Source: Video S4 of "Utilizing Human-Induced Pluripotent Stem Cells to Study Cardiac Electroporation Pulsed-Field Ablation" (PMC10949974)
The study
The authors grow heart muscle cells, derived from human induced pluripotent stem cells of a healthy donor, as circular sheets, apply strong electric pulses (pulsed-field ablation) through two needle electrodes, and map the electrical activity of the sheets.

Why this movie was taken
It belongs to the arrhythmia tests. Before treatment this sheet carried a single rotor (a rotating wave; companion Video S3). High-frequency biphasic pulses were then given point by point at five consecutive places along the mid-horizontal line, 50 pulses per place. The movie shows the whole sheet after this treatment, by optical voltage mapping at 37°C with blebbistatin. The dye or sensor (FluoVolt or ArcLight) is not stated for this movie. Dark red to orange to white probably means increasing depolarization; black outside the disc is masked background. The camera recorded at 260 frames/s; playback speed, exact time after ablation and scale are not given.

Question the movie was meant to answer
What electrical activity is present in the sheet after a line of ablation, and how does it spread?

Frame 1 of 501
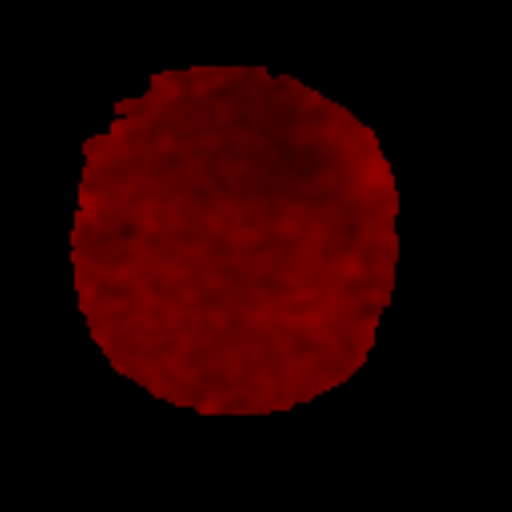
This disc is a sheet of human iPSC-derived cardiomyocytes, coupled by gap junctions so that the whole sheet can act as one excitable tissue. When a cell fires, sodium and calcium currents depolarize it, and current passing into its resting neighbours brings them to threshold, so the action potential travels as a wave. Refractory cells behind the front stop it from turning straight back. A rotor persists when the wave keeps meeting recovered tissue around its path, as it did here before treatment. Blebbistatin blocks contraction, so the fluorescence should report voltage rather than movement.

The pulses permeabilize membranes, and cells along the treated midline may have lost excitability or coupling. The experiment asks whether that line has ended re-entry, and whether the halves on either side still share waves.

At this moment the sheet looks nearly quiet: signal is low and mottled, with no front and no rotating arm, which fits cells at or near rest between beats. One slightly brighter spot at the right rim above the midline could be the last cells of a beat still repolarizing, or the start of activity; one frame cannot tell which. A faintly darker patch beside it may be baseline unevenness. The midline does not stand out either, because at rest, living and silenced tissue can look alike in this signal.

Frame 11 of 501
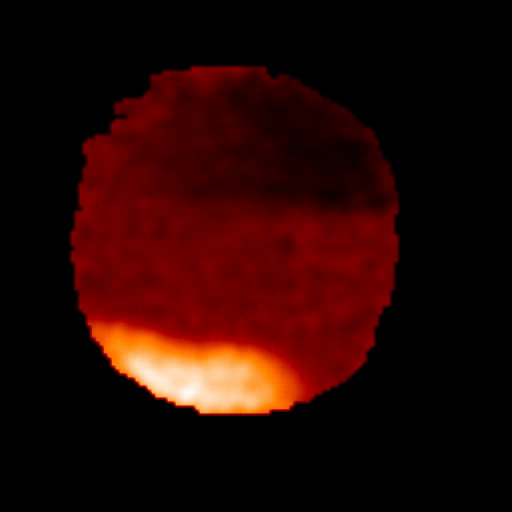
Cells at the lower-left rim have fired and are recruiting the lower half of the sheet. Activation began as a small spot in quiet tissue around frame 5 and grew outward as one connected region, with no arm rotating into it. That suggests a focal source, probably spontaneously firing cells, although one beat cannot exclude a wave arriving through a path too faint to see. The wave runs along the rim to the bottom of the disc. Cells further in fire within a few frames of their rim neighbours, but only up to an inner edge where the signal tapers off well short of the midline. Weaker coupling or excitability nearer the pulses could explain that limit.

The upper half does not join in. Its right side lost its brighter rim spot and darkened within the first eight frames, so that spot was not a beat starting; more probably the upper cells have just finished repolarizing from a beat before the movie began. The dark region's straight lower edge lies a little above the midline, near the treated line. A separate upper beat would mean the halves are electrically divided, but neither wave has yet been seen to test that line.

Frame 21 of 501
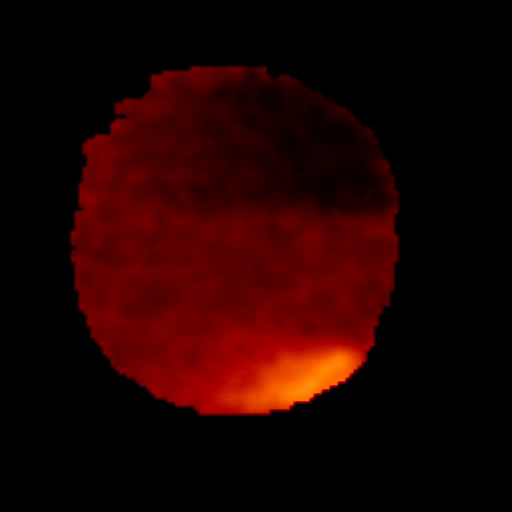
The wave crosses the bottom segment from left to right, reaches the lower-right rim and is dying out there. Repolarization follows in the same order: the lower-left cells, first to fire, recover first, and only cells at the lower right are still depolarized. Probably potassium currents are returning each region to rest as calcium current inactivates. No arm curls back into the recovered tissue, so this beat shows no re-entry.

The front's inward edge stopped well short of the midline along its whole path and held there, even though the cells just beyond it look quiet rather than refractory. Conduction block fits that better than slow spread. The broad central band shows no clear upstroke and lies between this edge and the straight border above. It is about a third of the disc's height and reaches further below the midline than above it. It is probably the ablated zone, wider than a thin line, with cells too damaged or uncoupled to fire. The upper half stays dark and does not respond, which supports electrical separation, but only its own beat would show it is still excitable.

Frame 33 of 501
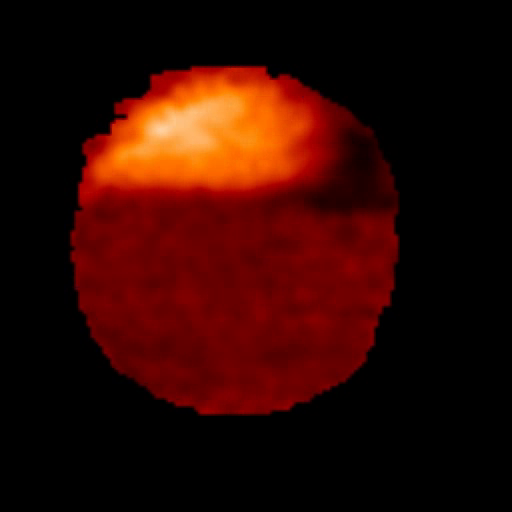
The upper cells now fire their own beat, so they are still excitable. It begins as a small focus at the upper-left rim while the lower wave is fading at the opposite, lower-right rim, and no activation links the two. The front then sweeps rightward, recruiting cells from the upper rim down to the central band, and only the far right remains unexcited. A separate pacemaking focus is the likeliest source, though delayed conduction along the left rim through too faint a path is not excluded.

The wave's lower edge runs almost straight along the band and does not advance into it as the front passes. With the lower wave also stopping short, this supports block from both sides, probably by damaged or uncoupled cells.

The cells that looked dark fire as the front reaches them, so their low signal was probably rest rather than damage. So far, no re-entry is visible.

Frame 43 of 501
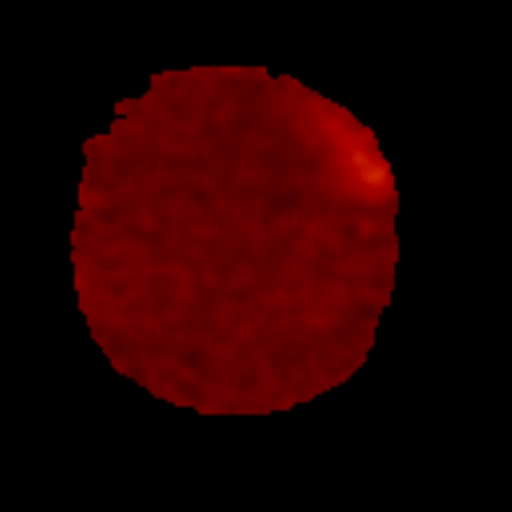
The upper beat has run its course and is dying out at the upper-right rim. The front recruited the last quiet cells on the right, and recovery followed from left to right, leaving only a fading patch of depolarized cells against that rim. Ahead of the wave lay only the sheet's edge and the central band, so it had no excitable tissue left to enter.

Even where the wave met the band at its right end, no activation crossed, and the lower cells stayed quiet although they had had time to recover from their own beat. Block is therefore a better explanation than refractoriness. No arm curled back into the recovered upper cells, so neither half has yet shown re-entry.

Most of the upper half now looks level with the quiet lower half, brighter than it was before this beat. This is probably the slow tail of repolarization, with the upper cells not yet back at their dark resting level; the spot at the right rim in the first frame would then fit the same stage of an earlier beat. Because resting brightness differs between regions, shade alone is a poor guide to voltage.

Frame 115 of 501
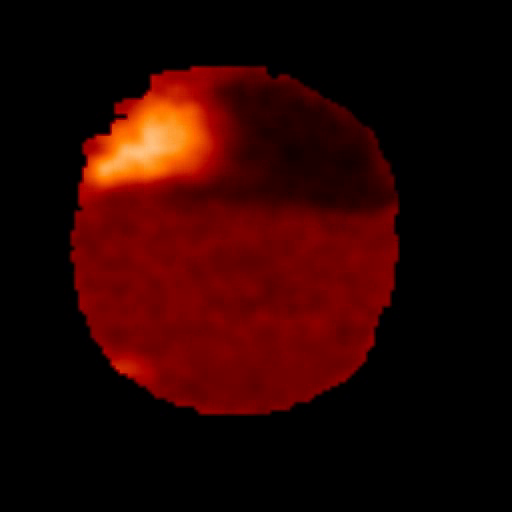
The two halves now beat as independent tissues with different rhythms. Upper cells fire from the same left-rim focus about every 43 frames, while the lower-left focus takes about 55. The lower focus led the first beat by some 19 frames and the next by about 7; now the upper focus has fired about 5 frames ahead, and its front is well advanced as the lower focus just begins. This changing order makes my earlier idea of delayed conduction along the left rim unlikely, and separate spontaneous pacemakers the better reading.

Each completed wave again sweeps left to right, stops at the central band and dies at the right rim. In the pauses between pairs of beats no front is visible anywhere, whereas a rotor would keep some tissue active throughout, so sustained re-entry looks absent. The band shows no clear upstroke, consistent with cells silenced by the pulses.

After each beat the upper cells, most clearly those on the right, sink back to the same dark level and hold near it until they fire again, which fits a slow tail of repolarization followed by rest. Why rest looks darker there than in the lower half is unclear; baseline processing may contribute.

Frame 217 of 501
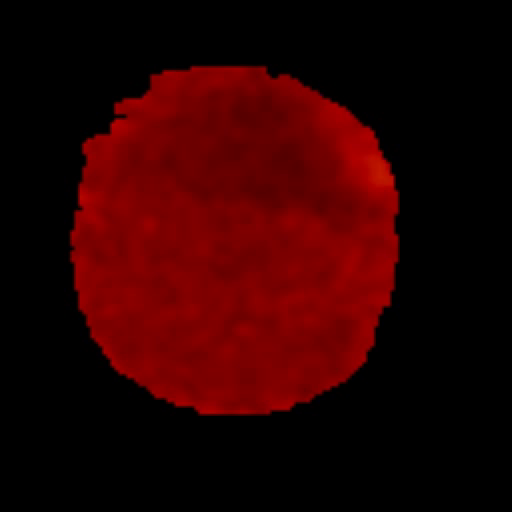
The two pacemakers keep firing separately, and each half keeps its own route: the lower cells fire along the bottom from left to right, then recover, and only afterwards does the upper left-rim focus send its wave to the right rim, where its last depolarized cells are now fading. The upper cells hold a cycle of about 43 frames and the lower cells one of about 55.

The lower cells therefore slip steadily behind. They lagged an upper beat by about 5 frames at the last note, and by the next lower beat the lag is about 17, probably because two untied pacemakers have different intrinsic rates. Hidden conduction with a dropped beat could also give a growing lag, but the central band shows no upstroke during either wave.

Each half falls quiet between its waves, so the rotor has not returned. The band dims and brightens along with the rest, so part of the shading probably reflects processing rather than voltage.

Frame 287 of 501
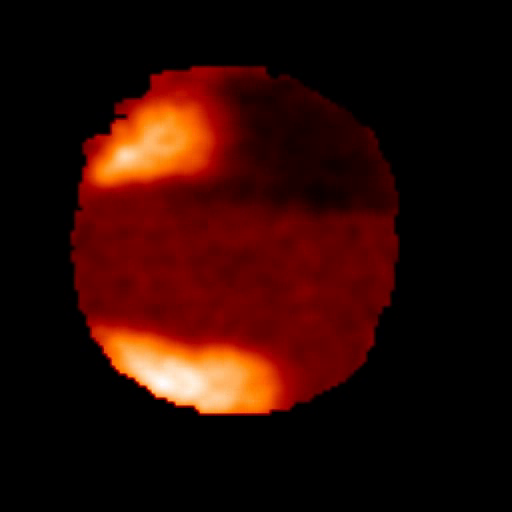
The two pacemakers have drifted back into near coincidence without becoming coupled. In the preceding pair of beats the lower wave was already dying at the lower-right rim while the upper one was well under way; in this pair both left-rim foci appear almost together, with the lower slightly larger at first appearance. The upper cycle is still about 42 frames and the lower still near 55, so roughly four upper beats pass for three lower ones. Independent clocks would realign like this by drift alone.

I had kept open hidden conduction with dropped beats. That now looks less likely, because the lower cells fire as early as the upper focus, leaving no time for a wave to travel down from it.

Waves now flank the central band simultaneously, yet it shows no upstroke from either side, consistent with lasting bidirectional block by damaged or uncoupled cells. Between beats both halves fell quiet and no arm turned back, so sustained re-entry remains absent.

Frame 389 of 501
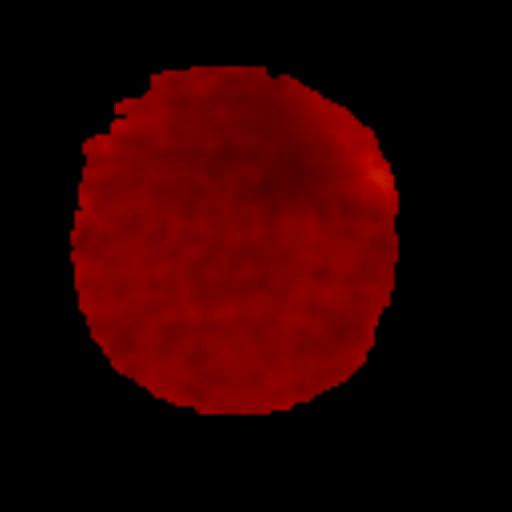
The two pacemakers have drifted apart again without disturbing each other's timing. The upper cells fire from their left-rim focus and carry their wave to the right rim, where the last cells are now repolarizing, while the lower cells stay quiet throughout that beat. The lower cells had finished their own wave before this upper beat began and had time to recover, so their silence again points to block rather than refractoriness.

The reverse test is also informative. The preceding lower wave started about 10 frames after the upper focus fired, overlapped the rest of that upper beat, and was still crossing the bottom when the upper left cells had already returned towards rest. It drew no second response from them, and the upper focus fired next after 42 frames, within its usual range. Earlier lower waves fell at other points in the upper cycle and shifted it no more than a frame or so. Current leaking across the central band would probably have shifted it, so any remaining coupling must be very weak. The lower cycle is still 55 frames.

Routes are unchanged, and each half falls quiet between its waves, so nothing suggests the rotor is recovering. Local depolarization lasts only some ten frames, which would be too brief for these cells at camera speed; the movie probably skips frames, so I would not convert these cycles to beating rates.

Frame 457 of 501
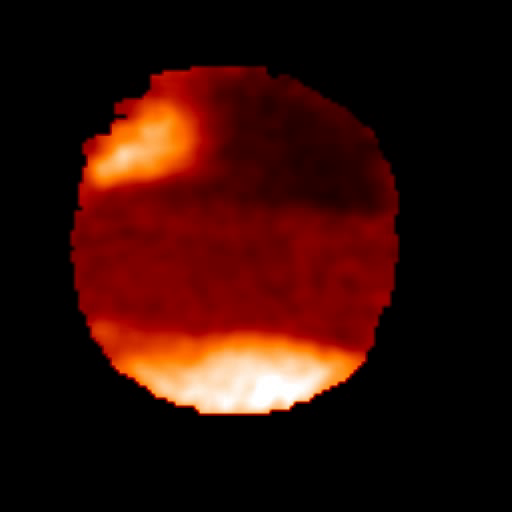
The two pacemakers have come back into overlap, but in a different order, which argues that neither controls the other. The lower focus fires first this time, and its wave has nearly crossed the bottom of the sheet while the upper front is still leaving the left rim. Four upper beats and three lower beats earlier the two began almost together, and in the matching overlap before that the upper cells clearly led.

I took that realignment as a sign of independent clocks, but weak coupling locked at four beats to three would also have produced it. Locked pacemakers should hold a fixed order, whereas the lower beat comes earlier at each overlap, so free drift now fits better. The cycles are unchanged at about 42–43 and 55 frames.

The lower wave ran beneath resting upper cells without recruiting them, and the central band again shows no upstroke. Block therefore persists, and I see no recovery of conduction and no re-entry.

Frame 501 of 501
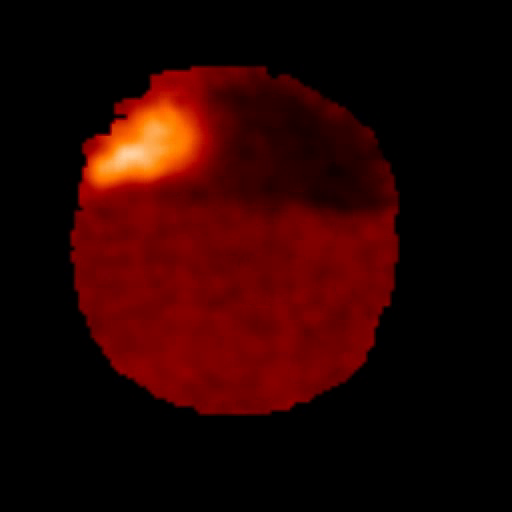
The sheet ends the movie as two separately paced tissues. Both waves ran side by side and died at their own right-hand rims, and the central band showed no upstroke between them. After a quiet pause, the upper focus fired again on its roughly 43-frame cycle, with its front back almost where it was. The lower cells have long recovered yet remain silent, as their own 55-frame cycle is only just completing.

Early in the pause only the upper cells darkened, most on the side that fires last, and they then held near that level until the next beat. A slower final repolarization than in the lower cells fits this. The darker resting level itself may come from local baseline correction rather than voltage.

The ablated band thus acts as lasting two-way block for the length of this recording: both of its borders stop the last waves where they stopped the first, and no re-entry appears. The rotor in the companion movie turned about every 26 frames, faster than either focus if both movies share one frame interval, so it could have suppressed them, and its loss freed them; pulse injury could also have provoked them. Whether the band's cells are dead or only stunned remains unknown.

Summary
The cardiomyocytes fire action potentials that spread through gap-junction-coupled neighbours, and the treated sheet behaves as two separate tissues. The first frame was probably the tail of an upper beat: its bright right-rim spot faded within eight frames, matches the fading beat at frame 389, and falls where the upper rhythm predicts one. A lower-left rim focus fired at about frame 5, and its wave ran along the bottom and died at the lower-right rim by about frame 24. An upper-left rim focus fired at frame 24, and by frame 33 its front was sweeping rightward along a straight edge at the silent central band; it died out by about frame 45. The upper cells completed eleven beats, 42 to 44 frames apart, and began a twelfth. The lower cells fired nine times, 55 to 56 frames apart. The two foci therefore drifted: upper led by about 5 frames near frame 115, they nearly coincided near 282, and lower led by about 8 near 450. At frame 501 the upper focus had fired again while the lower cells were only just due.

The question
The movie answers this clearly for its own duration. Two apparently focal, regular rhythms are present, one in each half, and each wave spreads left to right without crossing the central band. Frames 33 and 43 show the upper wave stopping there; frames 11 and 21 show the lower wave doing so. Averaged over all beats, the band shows no upstroke, and the two edges where waves stop do not shift. Frames 115, 287 and 457 show the changing order that argues for independent pacemakers, and neither cycle shifts by more than a frame or so when the other half fires. No sustained rotating wave appears, and each half falls quiet between its beats. In the companion movie before treatment, a rotor turned about every 26 frames and its wave crossed the midline, so the block was absent then, which supports ablation as its cause. The movie cannot show how the rotor ended, whether block is permanent, or whether re-entry could be induced by pacing.

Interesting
1. The silent band is much broader than a thin line: about a third of the disc's height, reaching roughly a quarter of the disc below the midline but only a tenth above it. Pulses may have stunned cells beyond those they killed, or the treated line may have sat below the middle. Before treatment, waves activated the midline and lower sheet, so inexcitable tissue there from the start is unlikely. I am confident of the silence, not its cause. Test: membrane-integrity and connexin-43 staining, with repeat mapping over hours to days.

2. Both pacemakers sit at the left rim. Rim cells have fewer neighbours drawing current, so automatic cells there may capture the sheet more easily; pulse injury could also provoke firing. The rotor was faster than either focus if the movies share one frame interval, so it could have hidden them. The location is clear, the reason a guess. Test: map spontaneous foci in untreated and treated sheets, and apply an If blocker such as ivabradine.

3. Upper cells, especially on the right, return to rest more slowly than lower cells and settle at a darker level, flat by about 30 frames after their focus fires. The slower tail could be real late repolarization; the darker level may be local baseline correction, since the upper central part also read dark before treatment. Confidence is low. Test: examine unprocessed traces and record membrane potential with microelectrodes in both halves.

